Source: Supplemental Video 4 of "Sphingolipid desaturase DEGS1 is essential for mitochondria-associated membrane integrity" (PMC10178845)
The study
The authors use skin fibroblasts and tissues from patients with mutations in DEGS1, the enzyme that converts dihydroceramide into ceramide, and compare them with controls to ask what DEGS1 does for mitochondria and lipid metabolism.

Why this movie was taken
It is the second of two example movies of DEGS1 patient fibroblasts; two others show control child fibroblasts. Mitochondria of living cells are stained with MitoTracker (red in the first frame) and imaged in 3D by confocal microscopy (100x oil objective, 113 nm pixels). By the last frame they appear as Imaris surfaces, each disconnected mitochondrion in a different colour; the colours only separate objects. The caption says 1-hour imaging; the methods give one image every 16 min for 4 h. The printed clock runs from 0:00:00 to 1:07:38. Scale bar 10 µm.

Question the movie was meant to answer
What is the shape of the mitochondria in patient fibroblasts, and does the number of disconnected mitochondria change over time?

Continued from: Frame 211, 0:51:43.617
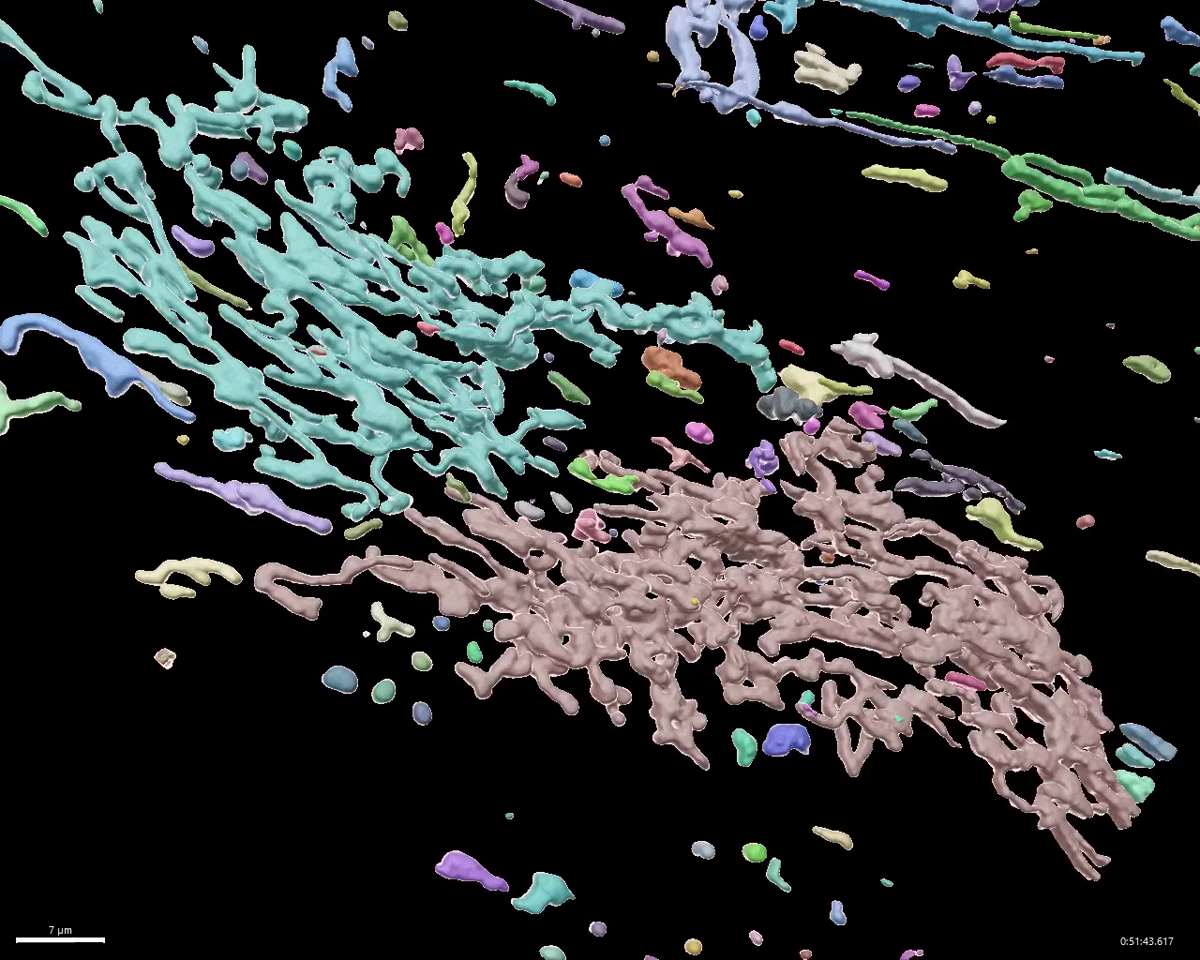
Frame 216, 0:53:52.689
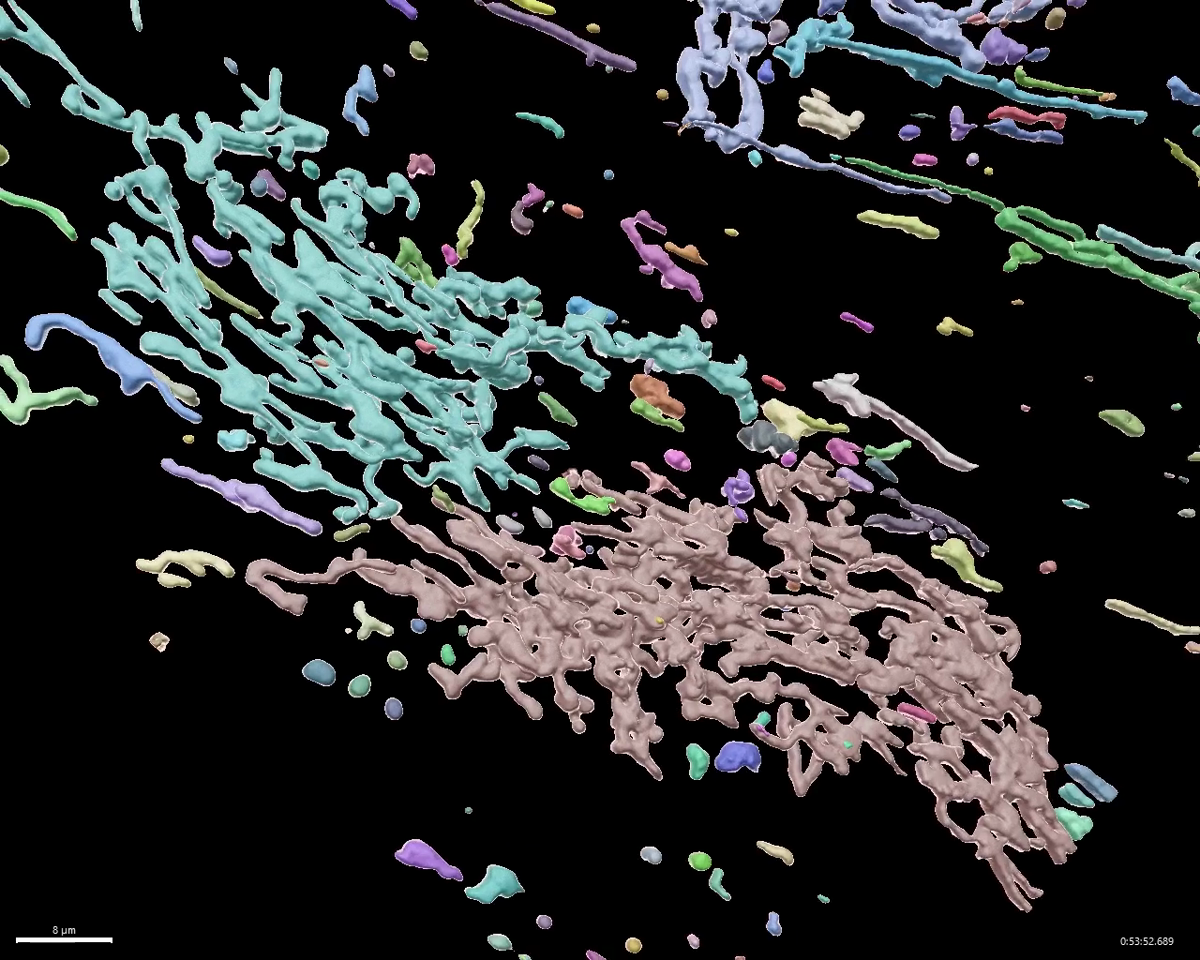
The patient's mitochondria show no biological change up to 53:52: both large networks, the cluster of short pieces between them and the detached pieces keep their forms and contacts while the view turns and widens slightly. The volume that appeared before 51:43 is being held, so the division of the reticulum has been sampled only once and cannot yet be called lasting.

The held volume does show how slight that division is. On one flank of the probable nucleus, tubule tips of the two networks lie about a micrometre or less apart. On the other, a long arm of one network ends against short pieces that almost reach its counterpart, perhaps the remains of a continuous strand. One tip-to-side fusion could therefore reunite the networks, as the branched mesh was apparently regained earlier. Such narrow gaps could equally be dim tubule necks lost by the segmentation, so the split is weak evidence for impaired fusion in DEGS1 deficiency.

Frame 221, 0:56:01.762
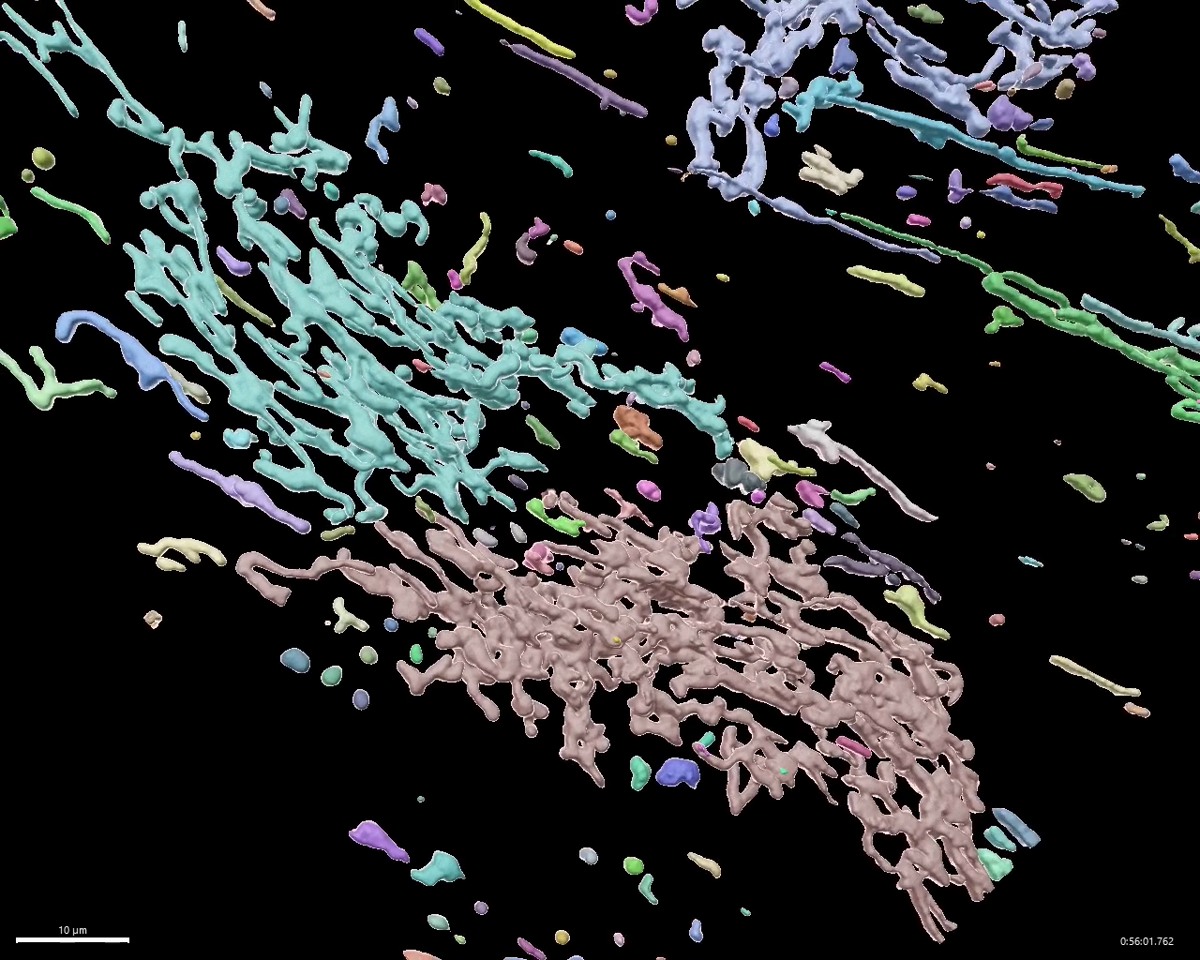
The patient's mitochondria show no biological change up to 56:01: both large networks in the left cell and the short pieces between them keep their contacts while the view turns and widens. The volume that appeared before 51:43 is still held, and at a spacing of roughly 17 minutes the next falls near 69 minutes, after the clock ends. The split will therefore probably go untested.

The wider view brings back more of the neighbouring cell, where thick, looped branches on either side of its probable nucleus still belong to one object. Division of the reticulum is thus not shared by both patient cells at this time point, arguing against a uniform, field-wide fragmentation. The left cell's thinner bridges may simply be easier to cut, or easier to lose from the segmentation as stain fades, so the difference does not separate real fission from dimming.

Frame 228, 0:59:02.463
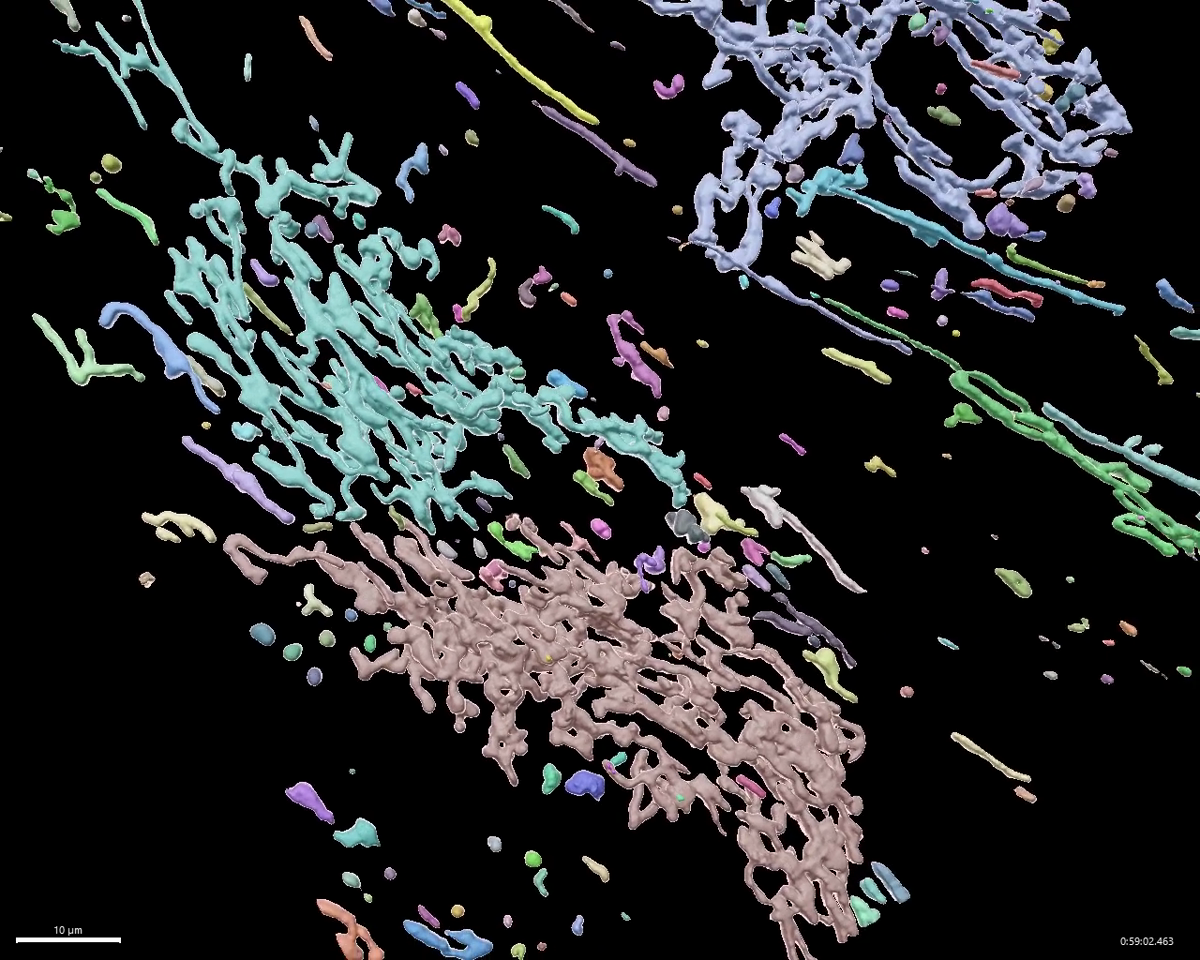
The patient's mitochondria show no biological change up to 59:02. The left cell's two large networks still face each other across the same short pieces, and the rounded mitochondria at its margin keep their places while the view turns and widens. One volume is still held, so neither lasting separation nor reunion of the networks can be claimed.

The wider view shows more of the neighbouring cell's reticulum curving around most of its probable nucleus as one object, which strengthens the earlier point that division is not field-wide. Beside this cell, probably in a narrow process, a long separate mitochondrion has parallel strands joined into loops and a thin tail. At 0:00 this stretch held only separate rods and a few short forked pieces, so connected tubules have been gained here while the left cell's network lost connections. They may have fused, extended or moved in along microtubules; a slight change in the depth imaged is also possible. Mitochondria in different cells normally cannot fuse across plasma membranes, so the field-wide count also depends on how many cells and processes are included.

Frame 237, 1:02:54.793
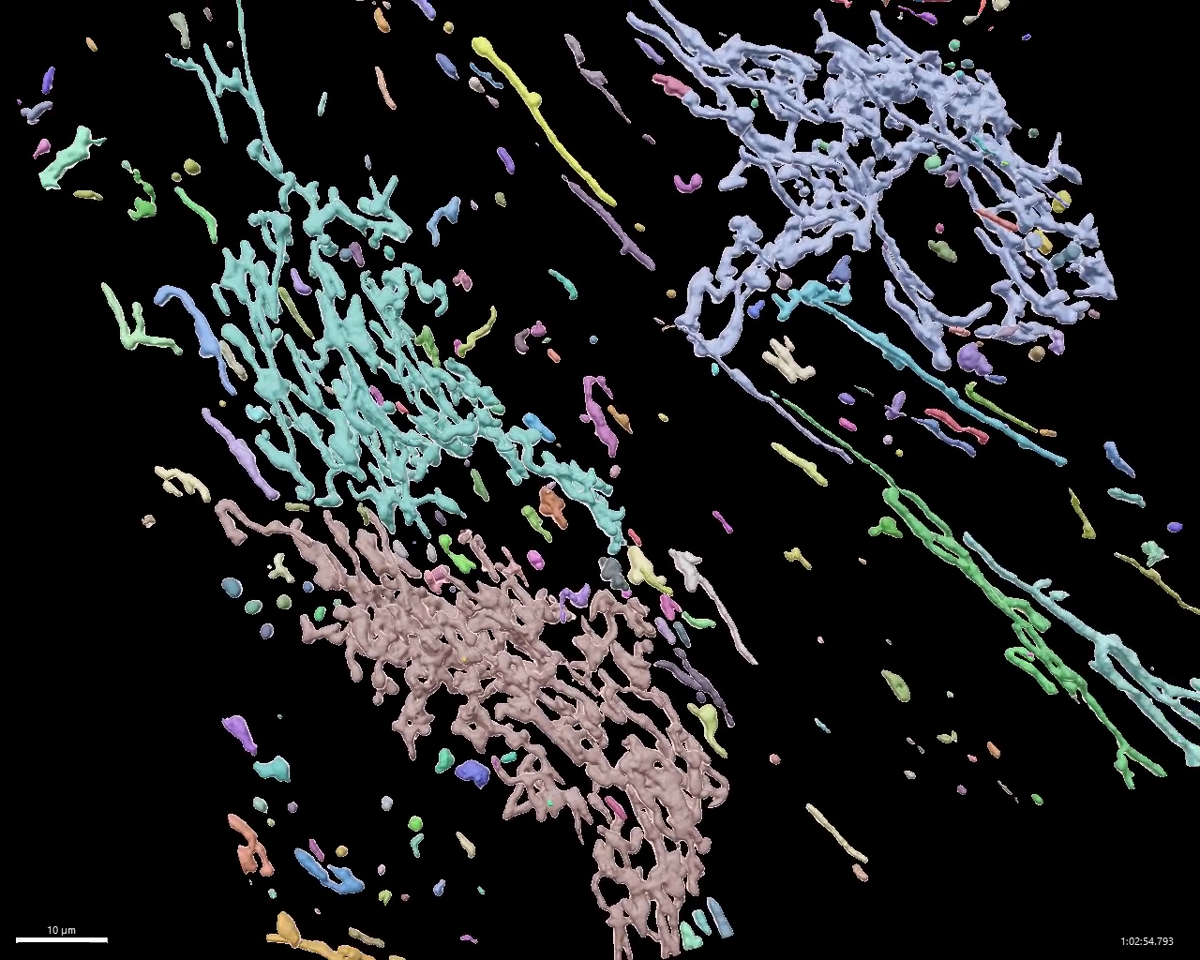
The patient's mitochondria show no biological change up to 1:02:54: the left cell's two large networks, the short pieces between them and the looped mitochondrion in the process keep their forms and contacts while the view turns and widens. The volume that appeared before 51:43 is still held, so the split remains a single observation.

The wider view shows how the neighbouring cell's perinuclear mesh may meet mitochondria in the process. A thin tubule extends from the mesh and runs beside the looped mitochondrion's tail for several micrometres, perhaps a micrometre apart, without being scored as joined. If both lie in the same cell, they probably follow nearby microtubules and could exchange contents after one fusion; if a plasma membrane separates them, they could not. Farther along, the looped mitochondrion forks, and a second long one beside it splits into parallel strands. The separate mitochondria here are now roughly 40 to 60 µm long, whereas the longest in this stretch at 0:00 measured just under 20 µm. Such a gain fits tip-to-tip and tip-to-side fusion of aligned rods, though arrival of already long mitochondria would look the same. It argues further against general fragmentation, without showing that fusion is normal.

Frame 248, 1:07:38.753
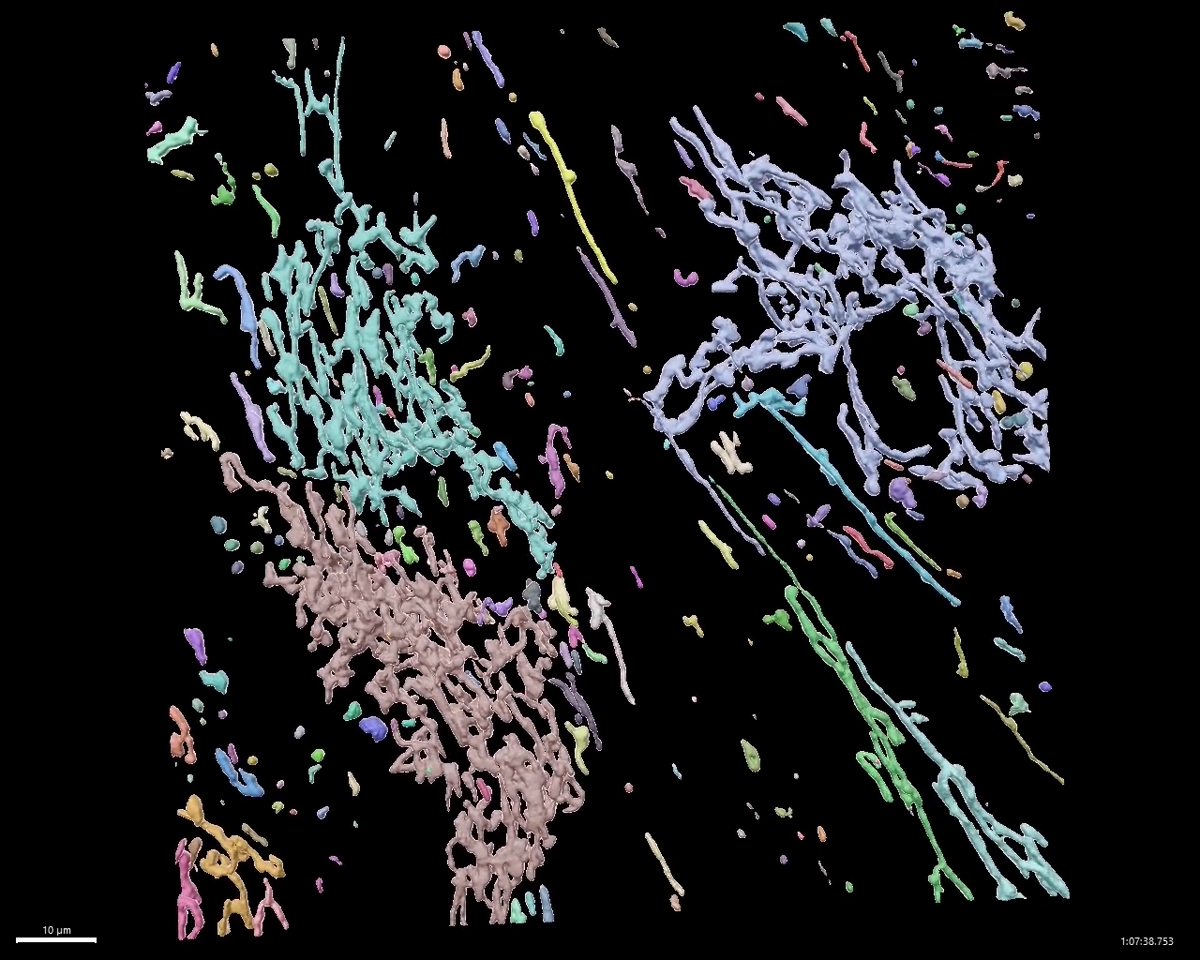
The patient's mitochondria show no biological change up to 1:07:38. Both large networks in the left cell, the short pieces between them and the neighbour's reticulum keep their forms and contacts while the view widens. The clock stops just before another volume would be due, so the hour contains only four samples, and the last split is never retested.

The full field shows that several networks continue beyond the imaged volume. The neighbour's reticulum and the left cell's tapering end stop abruptly at its edges, as do branched pieces in a corner, probably from a third cell. The two long mitochondria in the process also end near the boundary, so pieces scored as separate could join outside it.

The full field can also be compared with 0:00. Visible separate pieces larger than about 1.6 µm² rise from about 120 to about 150, although the total projected surface is only about 4% lower. The left cell's reticulum has lost connections while long, looped mitochondria have appeared in the process. Overall, these DEGS1-deficient cells keep extensive branched networks alongside many small mitochondria, with connections both lost and regained. That fits continuing fusion and fission, but real remodelling cannot be cleanly separated from thresholding, and a DEGS1 effect requires the control movies.

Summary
In these DEGS1 patient fibroblasts, mitochondria form branched networks around the probable nuclei, with many small separate mitochondria around them. Elongated cell shape and probably microtubules align the tubules, while fission and fusion would be expected to set their connections. Only four volumes are shown, about 17 minutes apart and each held while the view turned, so the movie shows net changes, not individual events.

At 0:00 the left cell's mitochondria were scored mostly as one reticulum. In the volume shown from shortly after 17 minutes, large branched pieces were separate. By 34:33 most of those regions had rejoined, while strands along one flank had separated. By 51:43 the reticulum was two large networks on either side of the probable nucleus; this was never retested before 1:07:38. The neighbouring cell's mesh was largely one object at the first and last volumes. Beside it, probably in a process, branched mitochondria roughly 40 to 60 µm long lay at the end where only rods and short forked pieces, none above about 20 µm, lay at 0:00. Loss and gain of connections fits continuing fission and fusion, though thin bridges near the segmentation threshold could mimic both.

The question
Mitochondria in these few cells range from large looped networks to long branched tubules, rods and dots, and are not generally fragmented. The number of separate ones rose: comparing full-field views, visible pieces above about 1.6 µm² went from about 120 at 0:00 to about 150 in the last volume. The two largest objects fell from about three quarters of the projected surface to just under half, because the left network divided.

The other patient movie does not repeat the rise (roughly 130 falling to 95). In the two control movies, one count ended somewhat higher and the other lower, while projected surface fell by about a quarter and two fifths, so thinning or breaking over the hour is not specific to patient cells. The clearer contrast is shape: at 0:00 the two largest objects hold about 75% and 60% of the surface in the patient movies but only about 20 to 30% in the controls. That suggests more connected mitochondria with DEGS1 mutations. Two movies per group, with differing cells and networks cut by the field's edge, cannot establish it.

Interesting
1. The left network divided beside the probable nucleus while its neighbour's stayed largely whole. Few bridges there may make a weak point, but projected surface also fell by about a tenth at that sample, so dimming may contribute. Confidence is moderate for the location, low for real fission. Imaging every few seconds, with photoactivatable matrix GFP spreading between halves, would test continuity; labelled DRP1 and ER would test for cutting.

2. The left cell's long parallel layout persisted while its connections changed, so cytoskeletal tracks may set position and a few bridges connectivity. Confidence is moderate for the layout, low for the cause. Brief nocodazole treatment with tubulin labelling, plus resegmentation at several thresholds, would test this.

3. Long looped mitochondria appeared beside the neighbouring cell during the same hour in which the left network divided, so connectivity changed in opposite directions in different places. Fusion of aligned rods, transport into the process or a changed imaging depth could explain them. Confidence is high for the change, low for the cause. Faster imaging with a membrane dye and matrix photoactivation would distinguish these; comparable control processes would show whether DEGS1 matters.

